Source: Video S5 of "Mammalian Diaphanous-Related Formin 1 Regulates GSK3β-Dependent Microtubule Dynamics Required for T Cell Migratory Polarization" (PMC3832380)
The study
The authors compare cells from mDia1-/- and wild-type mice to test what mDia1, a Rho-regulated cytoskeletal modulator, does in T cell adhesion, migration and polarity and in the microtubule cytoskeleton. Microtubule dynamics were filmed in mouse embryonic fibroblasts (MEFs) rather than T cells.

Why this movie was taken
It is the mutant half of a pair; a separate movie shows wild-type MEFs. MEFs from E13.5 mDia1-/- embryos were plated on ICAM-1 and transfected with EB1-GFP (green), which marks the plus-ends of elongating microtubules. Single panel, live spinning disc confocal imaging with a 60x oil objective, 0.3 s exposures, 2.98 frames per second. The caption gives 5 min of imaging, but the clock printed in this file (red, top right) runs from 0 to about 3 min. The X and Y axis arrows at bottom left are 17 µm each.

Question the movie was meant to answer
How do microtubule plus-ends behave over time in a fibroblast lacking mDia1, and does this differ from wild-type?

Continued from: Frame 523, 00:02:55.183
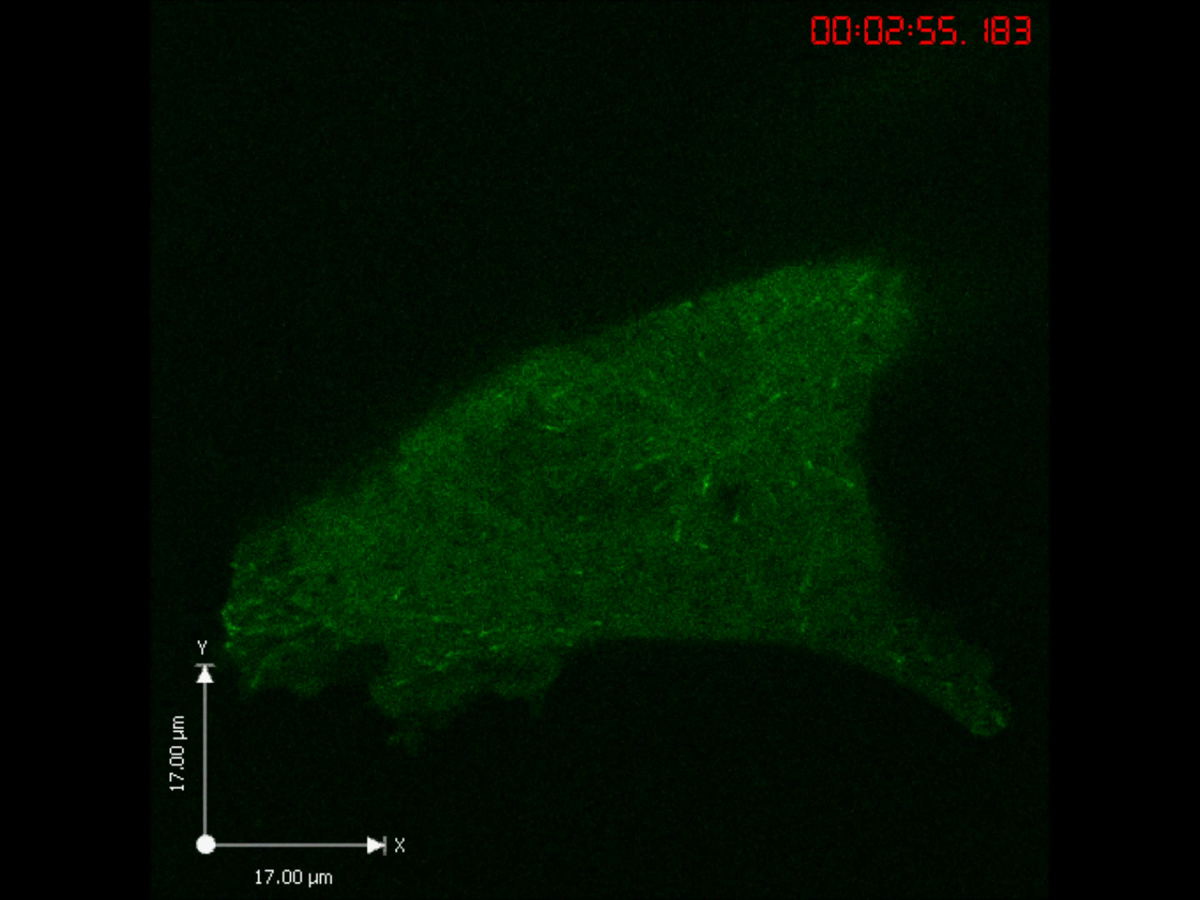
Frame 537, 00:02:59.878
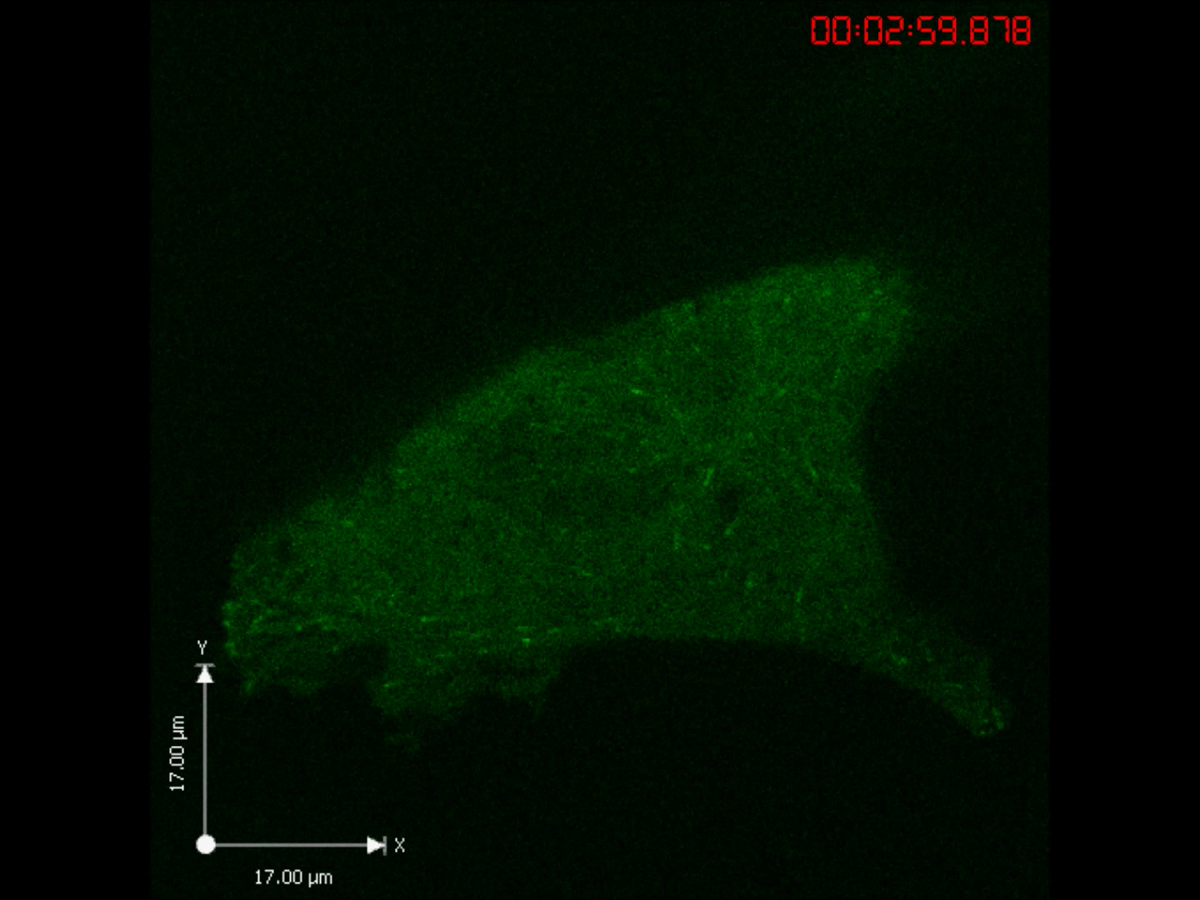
The aster keeps sending out growing ends to the close of the movie, including toward the nucleus and upper margin, so the fading there at 2:55 was not an end to growth. The EB1 comet that stands out between the nucleus and that margin is not new: it set out from the aster earlier and is still advancing, at about 0.2 µm/s. Over the nucleus, another moves about 1 µm toward the broad end while dimming. On the opposite side, the comet below the vacuole-like space moves about 1 µm further out in 4.7 s, again roughly 0.2 µm/s.

The bright spot near the presumed centrosome still holds its place but thins into a streak, favouring successive ends on one track or a microtubule tilting into the focal plane over a stalled end.

At the broad end, the streaks dim further with the whole cell, while comets in file along the thin lamella's inner border persist, some growing into its central lobe. Without mDia1, central nucleation and guided growth thus continue; altered speed or persistence can be judged only against wild-type.

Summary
In this mDia1-/- fibroblast, microtubules grow outward from a site beside the nucleus, almost certainly the centrosome, and their plus-ends reach the broad end and several corners. EB1 marks each end only while it elongates. About nine in ten followed comets move away from this site, from the first seconds to the last, at a steady 0.13–0.15 µm/s. At 0:00 growth is densest at the broad end. By 0:41–0:59 it forms a fan there, and one end reaches the concave edge, turns and runs along it. In the upper corner some ends grow back inward from 0:23. At 1:14 broad-end comets shorten and scatter; by 1:37 long parallel streaks return. From about 1:40 some ends appear to turn along the cortex there. The aster is clearest at 2:39–2:45, and late in the movie ends also grow into the thin lamella. Focus drifts between about 0:25 and 1:07, holds until about 2:05, then drifts back, and the cell loses about 30% of its signal after 2:33. That late loss, after a long steady period, points to focus more than to bleaching, so several apparent losses of comets are not losses of growth.

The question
The movie shows well how plus-ends behave without mDia1: they start centrally, grow outward, align into shared routes and reach the periphery, where some turn along the edge and others stop. The middle half of followed comets grow at 0.10–0.16 µm/s, with rare brief runs near 0.3 µm/s; the 0:00–0:23 and 2:39–2:45 frames show the outward growth best. In the companion wild-type cell, followed in the same way, comets also stream out from one centre, with the same share moving outward, at about 0.12 µm/s. These two cells therefore show no clear difference in growth speed or direction. That is one cell of each genotype, and the wild-type timing rests on the stated frame rate, so a small or cell-to-cell effect is not excluded. True catastrophe rate and the amount of stable microtubules, where mDia1 acts in other fibroblasts (PMC3962350), cannot be read from EB1 comets.

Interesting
1. The aster lies on the opposite side of the nucleus from the broad, comet-rich end (2:39). Centrosome position may be uncoupled from the main site of peripheral growth, or this cell may have no front. The position is secure; its meaning is a guess. Pericentrin labelling in many polarised cells of both genotypes would test it.

2. The outline is nearly but not wholly still. One lobe of the scalloped lamella pulls back by about 1 µm during the first two minutes, while the central lobe's faint rim advances by about 1 µm, mostly after 2:10. Focus was similar at 0:00 and 2:37, so the advance is probably real but small. F-actin and membrane imaging with z-stacks would test it.

3. Comets line up in file along the lamella's inner border and, from about 2:30, clearly enter its central lobe; another end crosses the lamella nearly to its edge by 2:55. Microtubules may follow actin bundles or older microtubules without needing mDia1. Alignment is clear; the guide is unknown. Imaging EB1 with tubulin and actin, then perturbing actin, would separate these.

